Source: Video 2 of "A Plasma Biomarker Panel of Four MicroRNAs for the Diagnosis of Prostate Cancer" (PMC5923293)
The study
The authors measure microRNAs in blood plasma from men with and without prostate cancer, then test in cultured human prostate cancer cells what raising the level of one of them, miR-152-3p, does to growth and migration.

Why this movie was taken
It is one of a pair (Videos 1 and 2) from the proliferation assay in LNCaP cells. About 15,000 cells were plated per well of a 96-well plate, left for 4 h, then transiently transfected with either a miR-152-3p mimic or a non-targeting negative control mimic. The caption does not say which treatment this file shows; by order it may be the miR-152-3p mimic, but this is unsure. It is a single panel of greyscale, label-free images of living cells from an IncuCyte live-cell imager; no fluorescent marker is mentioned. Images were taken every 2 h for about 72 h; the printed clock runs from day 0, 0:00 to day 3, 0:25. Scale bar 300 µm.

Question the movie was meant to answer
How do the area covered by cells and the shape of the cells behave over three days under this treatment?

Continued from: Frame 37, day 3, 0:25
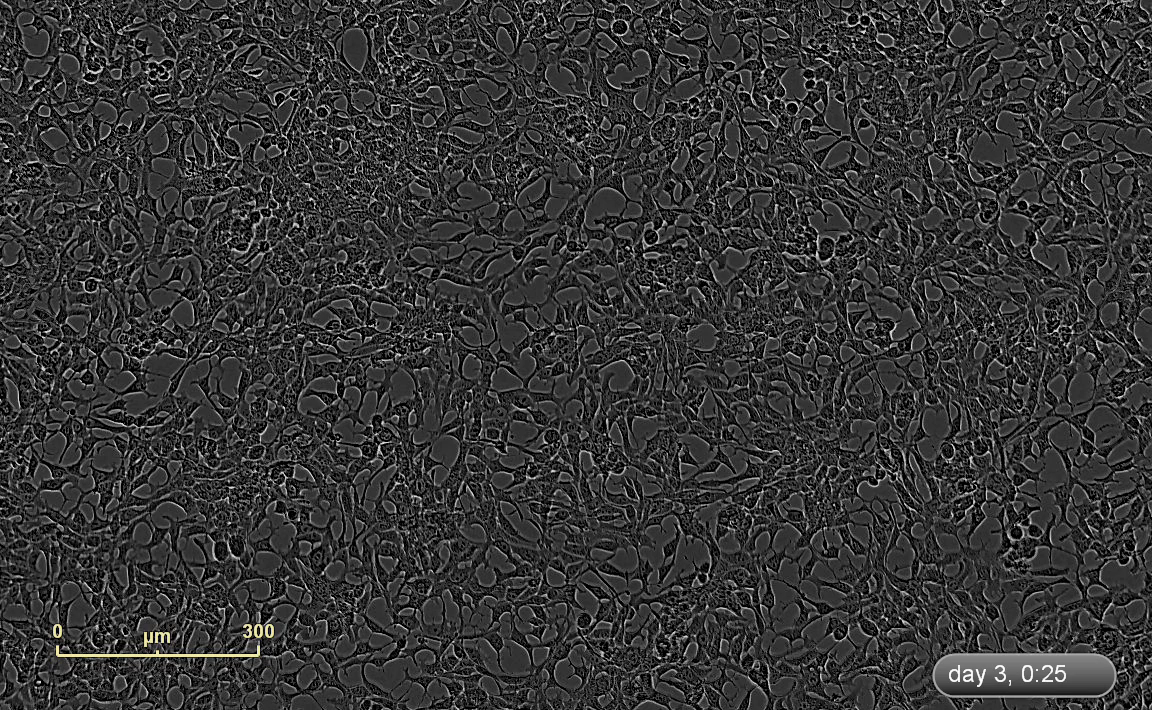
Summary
LNCaP cells cover plastic by spreading, crawling and dividing, while contraction and cell-cell adhesion pull the cover apart. At day 0, 0:00 most are round and loosely attached, covering about a quarter of the field. By about 20 h most have flattened into spindles and stars, probably through integrin adhesion and actin growth, and cover is about 43%, largely from spreading. Around day 1, 4:00 they form a branching network with broad bare lanes, about 51% covered. From then to day 2, 4:00 the network fills to about 85% with many more cell bodies; division is the likeliest source, with some immigration possible. Later gains are smaller because little plastic is left: gaps open and close within hours, yet by day 3, 0:25 cover is roughly 95%, with many small gaps. Tension between linked cells probably opens gaps, and crawling mends them. Round cells come and go throughout, as mitosis would produce, but local contraction also rounds cells. The best division candidate is on day 0, when a flat cell gives way to a tight doublet at 14:00 and two small spindles at 16:00. The mimic's identity and molecular effect cannot be seen.

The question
The movie answers the descriptive question clearly but the treatment question only partly. Covered area rises about 1% of the field per hour to day 1, 4:00, first by spreading, then about 1.6% per hour to day 2, 2:01, probably by proliferation, and about 0.5% per hour afterward. Shape changes from round to spindle or star-like with long processes, and cells remain elongated in an open network rather than a closed sheet. Growth is not arrested.

The paired well starts at similar cover and spreads at a similar or faster rate at first, but stalls near 43% from about 12 h to 26 h and ends near 80%. This well therefore filled faster. In other work miR-152-3p lowered LNCaP viability and raised the S and G2/M fractions (PMC5870254). If that holds here, this would be the control, against the guess from file order; if this is the miR-152-3p well, the mimic went with faster filling. One field of each cannot decide, and only the file labels, replicate wells and cell counts would.

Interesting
Cell groups contract into tight knots and later reopen, sometimes after many hours. This suggests a shifting balance between actomyosin tension and grip on plastic. I am fairly sure of the reversals, less of the mechanism. Myosin inhibition, E-cadherin blocking or a stickier coating should reduce knotting if it is right.

Cover gain shrinks on day 2, but the cells keep filling a steady share of what is bare: the remaining bare plastic halves about every 13 to 15 h both before and after day 2, 2:01. So the smaller gain need not mean slower division. I am fairly sure of the trend, less of its meaning, because cover is not cell number. Nuclear counts, EdU labelling and a death dye would test it.

Two giant spheres, each about 33 to 36 µm across, stay round for about 22 h (day 1, 0:00 to 22:00) and 18 h (day 1, 16:00 to day 2, 10:00). Each is then replaced by a bright granular patch, and a third very large sphere ends in a similar way. Prolonged mitotic arrest followed by death would fit; swelling or engulfed cells could also explain it. I am fairly sure these are separate cells with the same end, less of the cause. Histone-labelled imaging every few minutes with a death dye would test this.

